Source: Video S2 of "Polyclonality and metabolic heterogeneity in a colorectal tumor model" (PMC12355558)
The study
The authors induce clones in the adult Drosophila midgut by heat-shock; recombined intestinal stem cells lose both Apc homologues and express RasV12. They study the metabolism, clonal origin and motility of the resulting tumor cells.

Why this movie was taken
It is the knockdown half of a control/knockdown pair. Tumor cells express RNAi against Arpc2, a gene previously linked to cell motility, and the flybow cassette, which randomly labels clones: GFP (green), mCherry (red), mTurquoise2 (blue/cyan), mCitrine (yellow). Colours mark lineage, not activity. Digestive tracts (caption: three days past eclosion) were dissected, about 5-7 aligned side by side in low-melting agar and imaged live overnight ex vivo. One panel; 20-tile mosaic with 5-7 z-planes. One image per 22 min (caption; methods say 20 min), 47 frames. No clock or scale bar visible; scale not stated. Bacteria in the gut lumen can give non-specific autofluorescence; peristalsis can also displace cells.

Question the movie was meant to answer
How, if at all, do labelled tumor cells change position overnight when Arpc2 is knocked down, for comparison with controls?

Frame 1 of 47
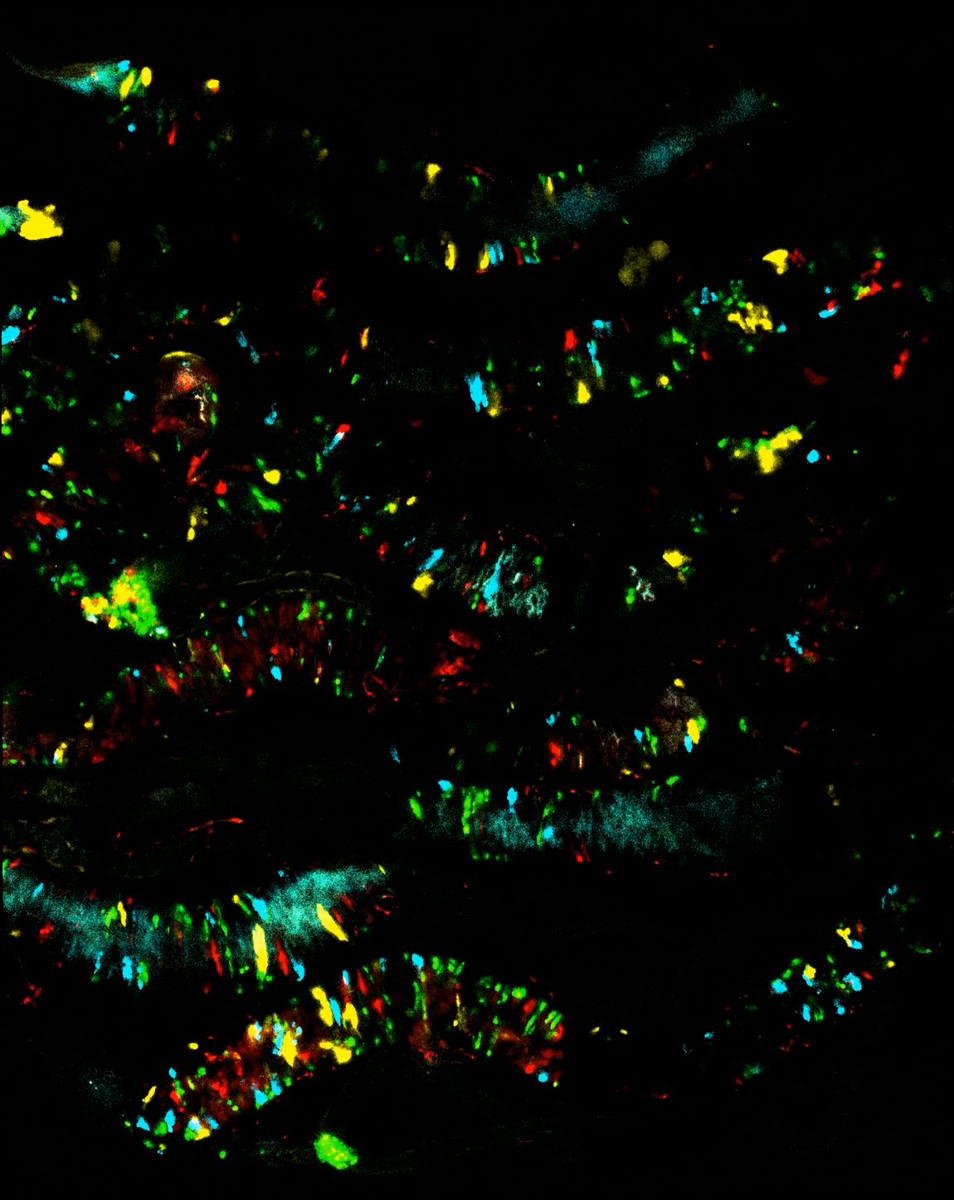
The fly midgut is a tube, one epithelial layer thick, wrapped in visceral muscle. Intestinal stem cells sit basally among large absorptive enterocytes and normally divide to replace lost cells. In the tumor clones, losing Apc releases Wnt signalling and RasV12 drives growth signalling, so recombined stem cells proliferate excessively. Arpc2 is a subunit of the Arp2/3 complex, which nucleates the branched actin that pushes out lamellipodia in many migrating cells. Its knockdown therefore tests whether tumor cells need that machinery to change position.

At the start, the tumor cells are dispersed along several guts as single cells and small groups. GFP, mCherry, mTurquoise2 and mCitrine lineages lie closely intermingled, so neighbours often carry different labels; this could reflect many separate founders, earlier mixing, or both. Many small, rounded cells line the gut margins, as expected for basal cells, while others are elongated across the wall, some probably differentiating or enterocyte-like. A few compact masses, including one where GFP and mCitrine cells adjoin, suggest local overgrowth or crowding. The diffuse mTurquoise2-channel haze along some guts is probably luminal autofluorescence rather than clones. One frame cannot show motility; later, individual displacement must be separated from peristalsis moving whole neighbourhoods together.

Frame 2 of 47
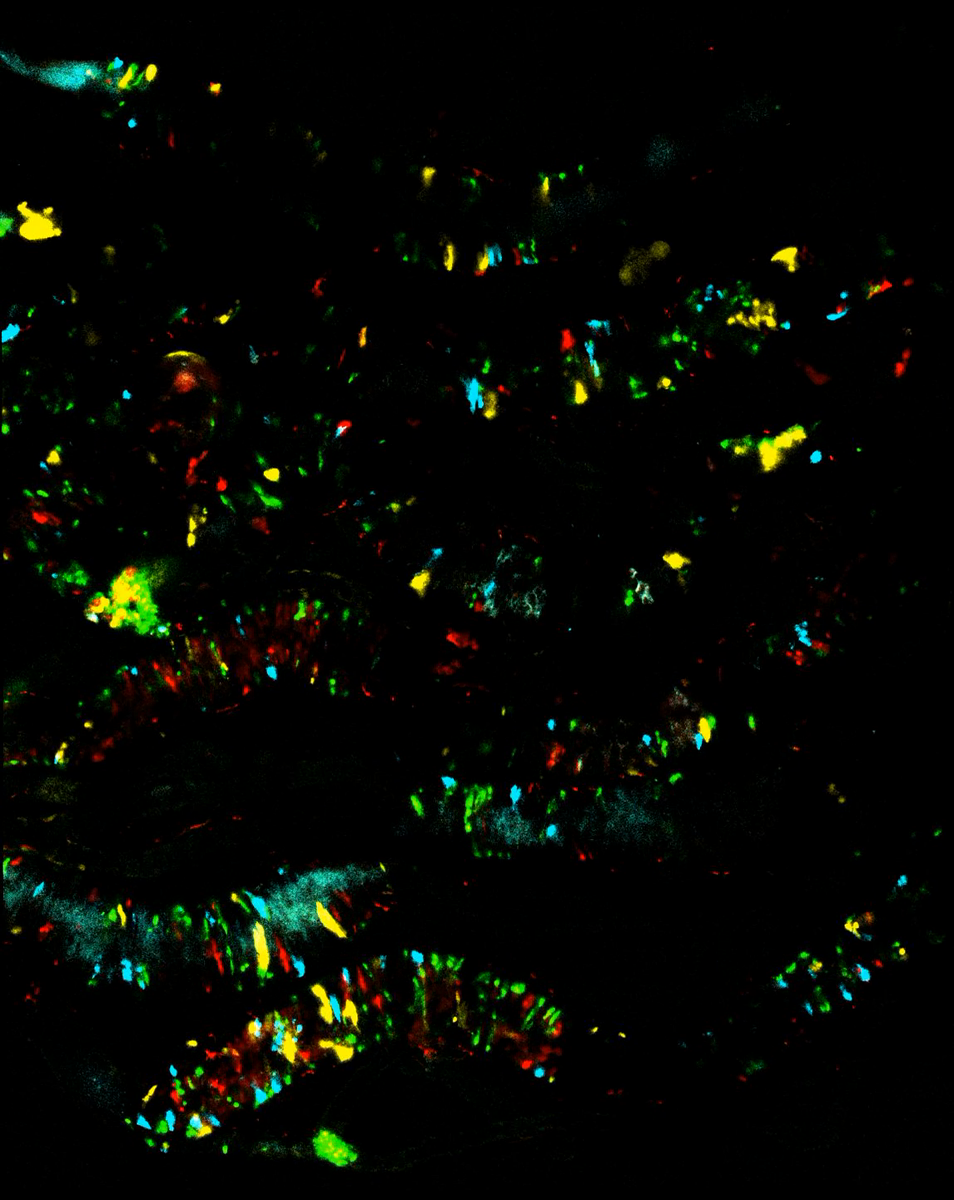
Over about 22 minutes, most tumor cells keep their neighbours, and the movement that is clear belongs to whole stretches of gut. In the gut at the lower right, mCitrine, mTurquoise2 and GFP cells shift in much the same direction, and mixed-lineage groups higher on that side also move a short way together. Because different lineages travel as a unit, visceral muscle contraction or the tissue settling in agar is the likelier cause than migration. Elsewhere, the elongated cells and the GFP–mCitrine mass hold their places.

The mTurquoise2-channel haze fades along two guts but persists in the lower-left one, while discrete cells beside it remain. That uneven loss fits luminal contents moving or leaving the imaged planes, and supports the autofluorescence reading. Some cells also dim, probably through a depth shift, so their fading is not evidence of death. One interval is too short to say whether Arpc2 knockdown limits motility.

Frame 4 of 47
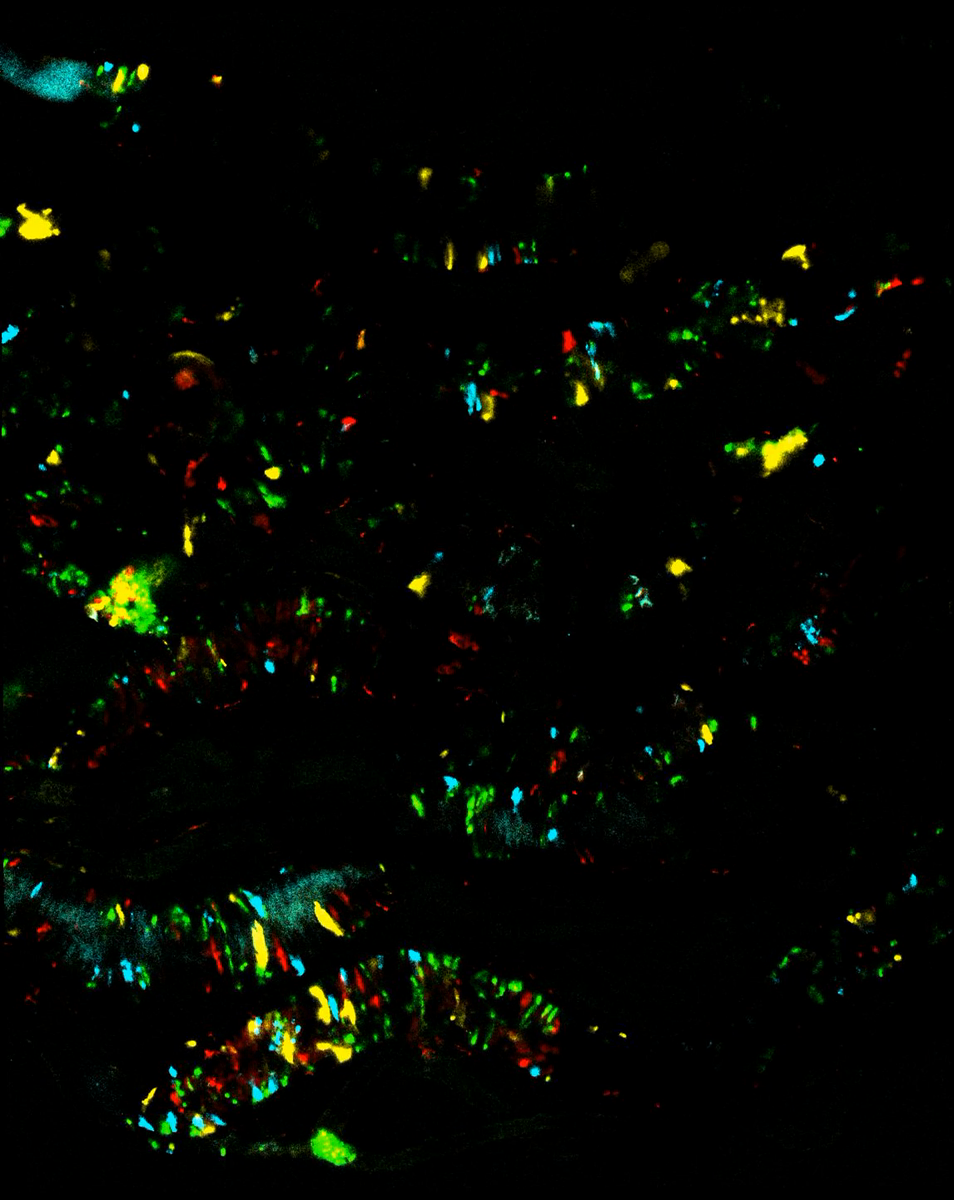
Over this roughly 44-minute interval the tumor cells remain largely stationary relative to their neighbours. Along the two lower-left guts, elongated mCitrine and mCherry cells and the small GFP cells at the margins keep nearly the same order and spacing, and the GFP–mCitrine mass stays put. Toward the right-hand ends of the guts, mixed-lineage groups continue a short drift in a shared direction. Such collective displacement fits continued settling or muscle-driven shortening of the tube, rather than each cell crawling.

In the lower-right gut, mTurquoise2, GFP and mCitrine cells dim together, so that stretch has probably moved out of the imaged planes; simultaneous death of several lineages is less likely. The faint net-like cells and dim mCherry cells also fade, by depth shift, bleaching or declining health. In the central gut the mTurquoise2-channel haze thins further while bright cells beside it persist, again favouring luminal contents. Low motility is consistent with Arpc2 loss, but needs the control and a longer record.

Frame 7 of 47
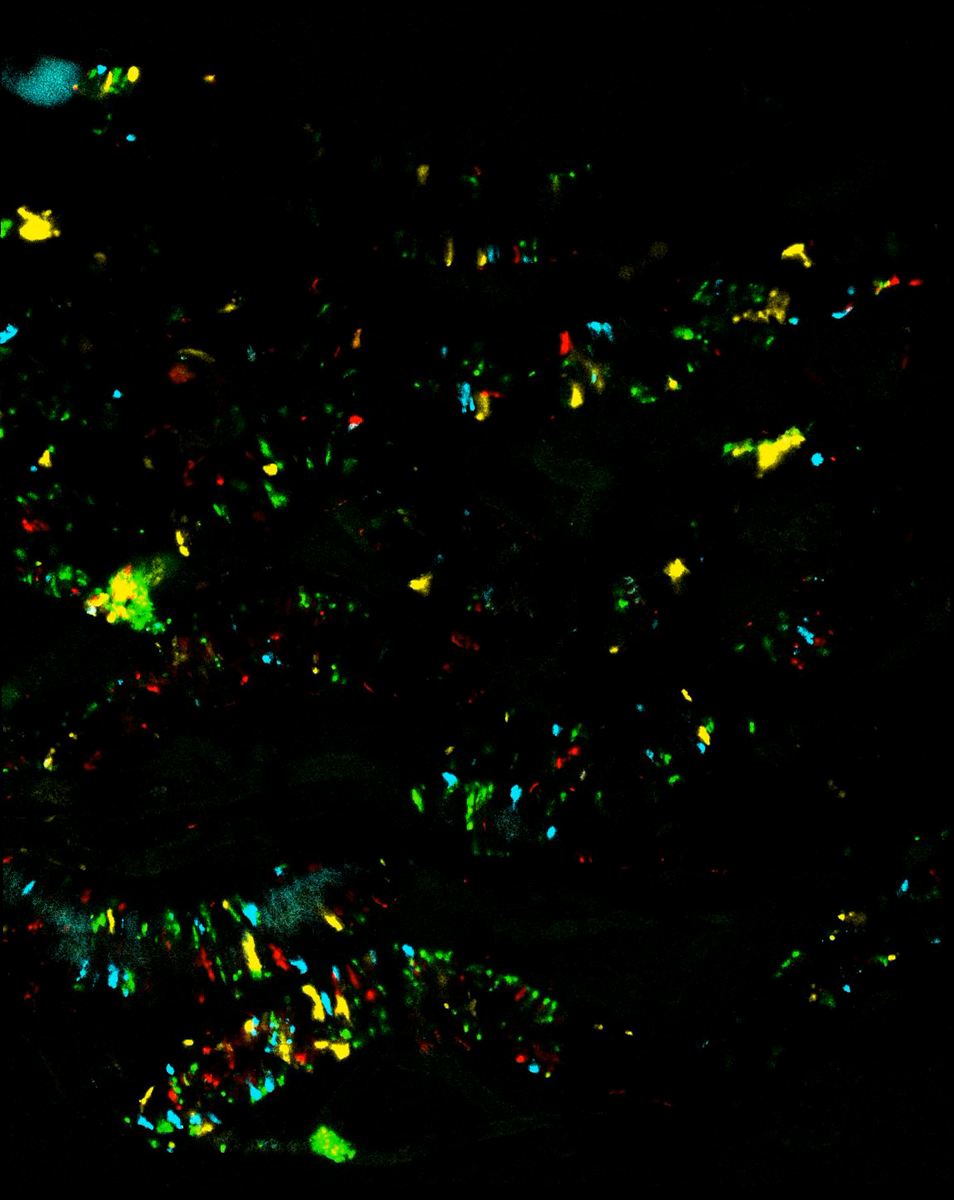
Over about 66 minutes the tumor cells still show no clear migration; what changes is how much of each cell remains visible. In the lower-left gut, the elongated mCitrine, mCherry and GFP cells slide slightly the same way and keep their order, as cells anchored in one wall would. In the arched half of the gut below, the elongated mCherry and GFP cells shorten toward the gut margin, losing roughly 60% and 40% of their visible area. They may be tilting out of the imaged planes, or contracting and dying as the explant ages. Near the end of the lower-left gut, an mCitrine cell beside the luminal haze also appears shorter, while an mTurquoise2 cell appears on the opposite side, as slight rolling of the tube would produce.

In the gut above, the broad, dim mCherry cells fade, partly return and fade again, while bright small cells nearby persist. Such a rebound suggests a changing focal plane, though declining health remains possible. In the upper-left gut, the luminal haze rounds up as the adjoining mixed-lineage group shifts with it, probably through muscle contraction. These passive movements neither demonstrate nor exclude an Arpc2 effect.

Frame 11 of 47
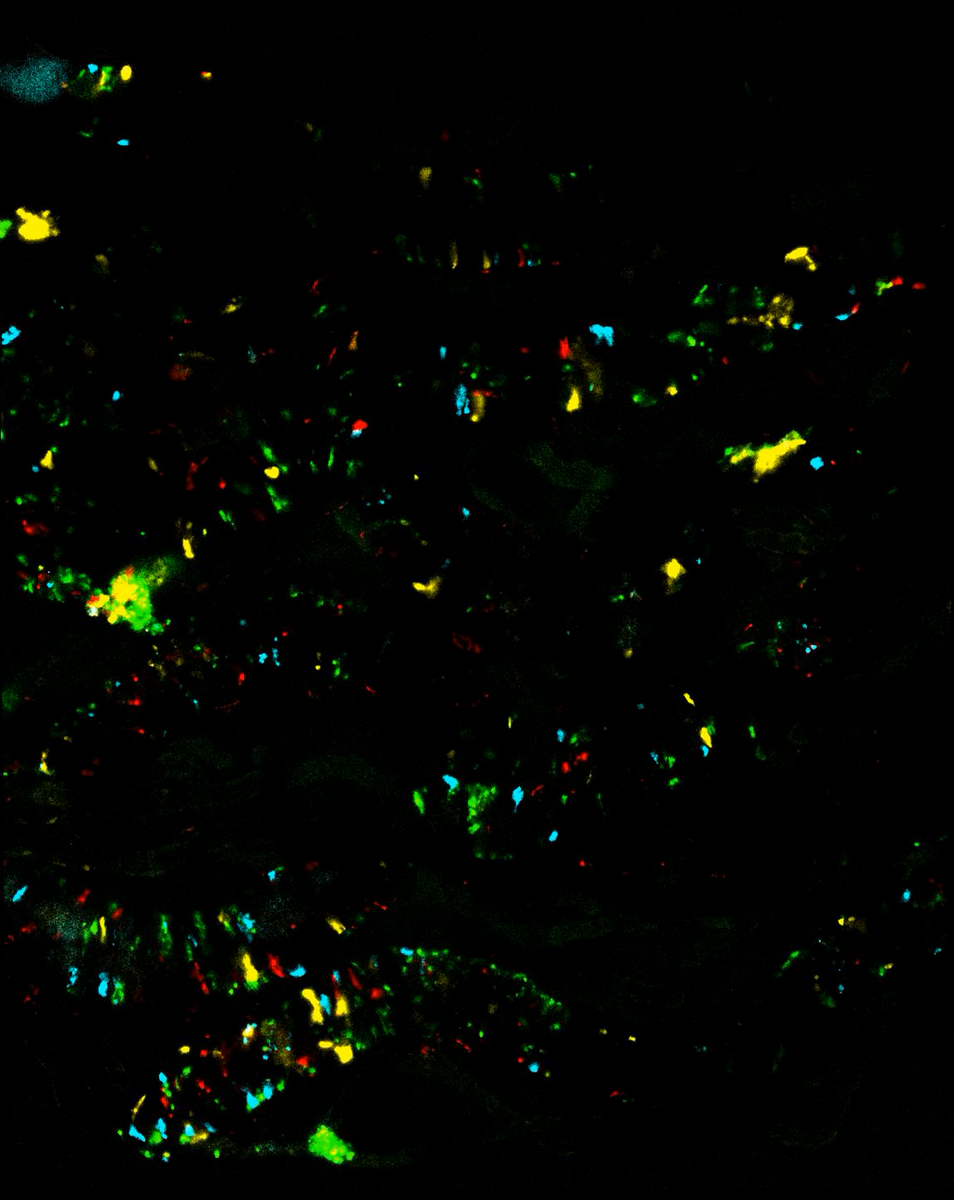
The tumor cells that remain visible stay anchored over these roughly 88 minutes, with no clear migration along or between guts. In the lower-left gut, mCitrine, mCherry and GFP neighbours keep their order while the luminal haze between them declines to a trace. This fits autofluorescent contents clearing or leaving the imaged planes.

The larger change is in the arched half of the gut below, where the last elongated GFP and mCherry cells give way to small GFP spots along the margin, with about half of both signals lost. Cells retracting or dying would leave such remnants, but a wall tilting out of focus could too. A tall mCitrine cell in the lower-left gut also shortens, and nearby mTurquoise2 and mCherry cells shrink or dim. Farther along the bend, an mCitrine body brightens briefly, then gives way to diffuse signal; it could be passing through focus, or a cell breaking up or being shed.

One isolated mCitrine cell near the middle gut changes from compact to bent without clearly relocating. It may be actively remodelling, which Arpc2 knockdown need not abolish, but rotation could look the same.

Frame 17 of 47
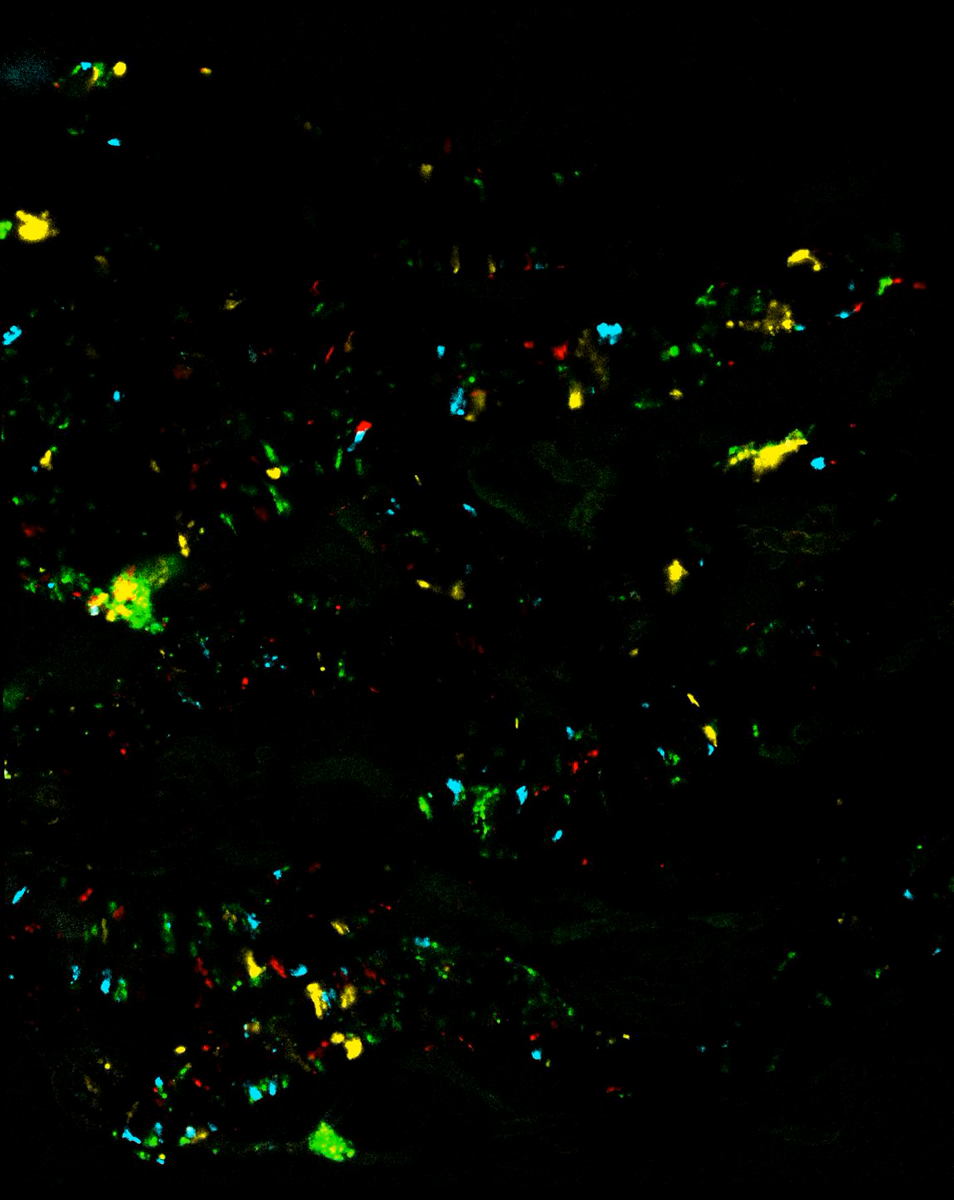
Most tumor cells still ride with their tissue over these roughly 132 minutes, but a few now change locally in ways that bulk drift explains less easily. The isolated mCitrine cell near the middle gut, bent earlier, lengthens and by the end shows two separated bodies. It could have divided, two overlapping cells could have parted, or the bridge between them could have dropped out of focus; without a nuclear marker, division remains a guess. An mCitrine cell in the upper-right gut becomes smoothly arched with little displacement, compatible with remodelling or rotation.

At the left edge, an mCitrine cell slides progressively toward the field boundary. Nearby mCherry cells shift less in that direction, so stretching or contraction of the gut is likely, although some individual movement is possible. In the right-hand guts, several lineages fade together, again favouring depth shift over selective death. Arpc2 knockdown evidently does not freeze cell shape, but sustained migration remains unproven.

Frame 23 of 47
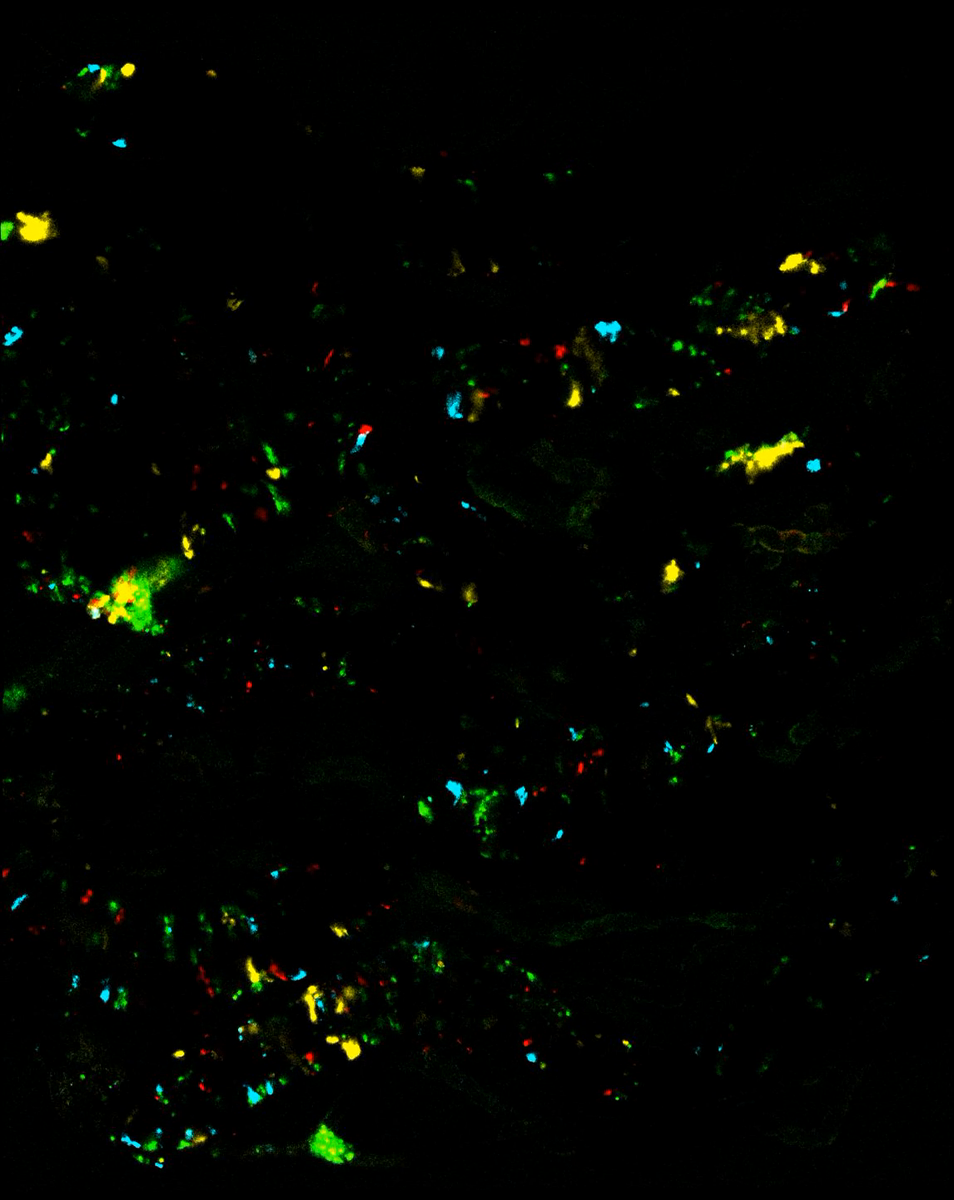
The tumor cells mostly stay among their neighbours, but the two mCitrine bodies near the middle gut draw apart by about a third over these 132 minutes. The bright one holds its place beside its surroundings, and the dim one shifts until it lies against a GFP cell that had been ahead of it. That weakens simple focus loss as the explanation for their gap. Separating daughters, creeping of the dim body, or sliding of one wall layer over another could all produce it.

In the mid-right gut, a compact mCitrine cell abruptly becomes two-lobed, then thins into a dim, branched form. A neighbouring mTurquoise2 cell, elongated at first, is lobed by the end, while GFP and other mCitrine cells nearby persist. The mCitrine cell may be extending processes, which formin- or Ena-driven actin could support without Arp2/3 in other cells, or both cells may be collapsing; rotation also remains possible. The arched mCitrine cell in the upper-right gut becomes thicker and lobed.

Elsewhere, right-hand lineages drift leftward together and the upper-left group shifts the other way, consistent with passive gut deformation. The GFP–mCitrine mass stays anchored.

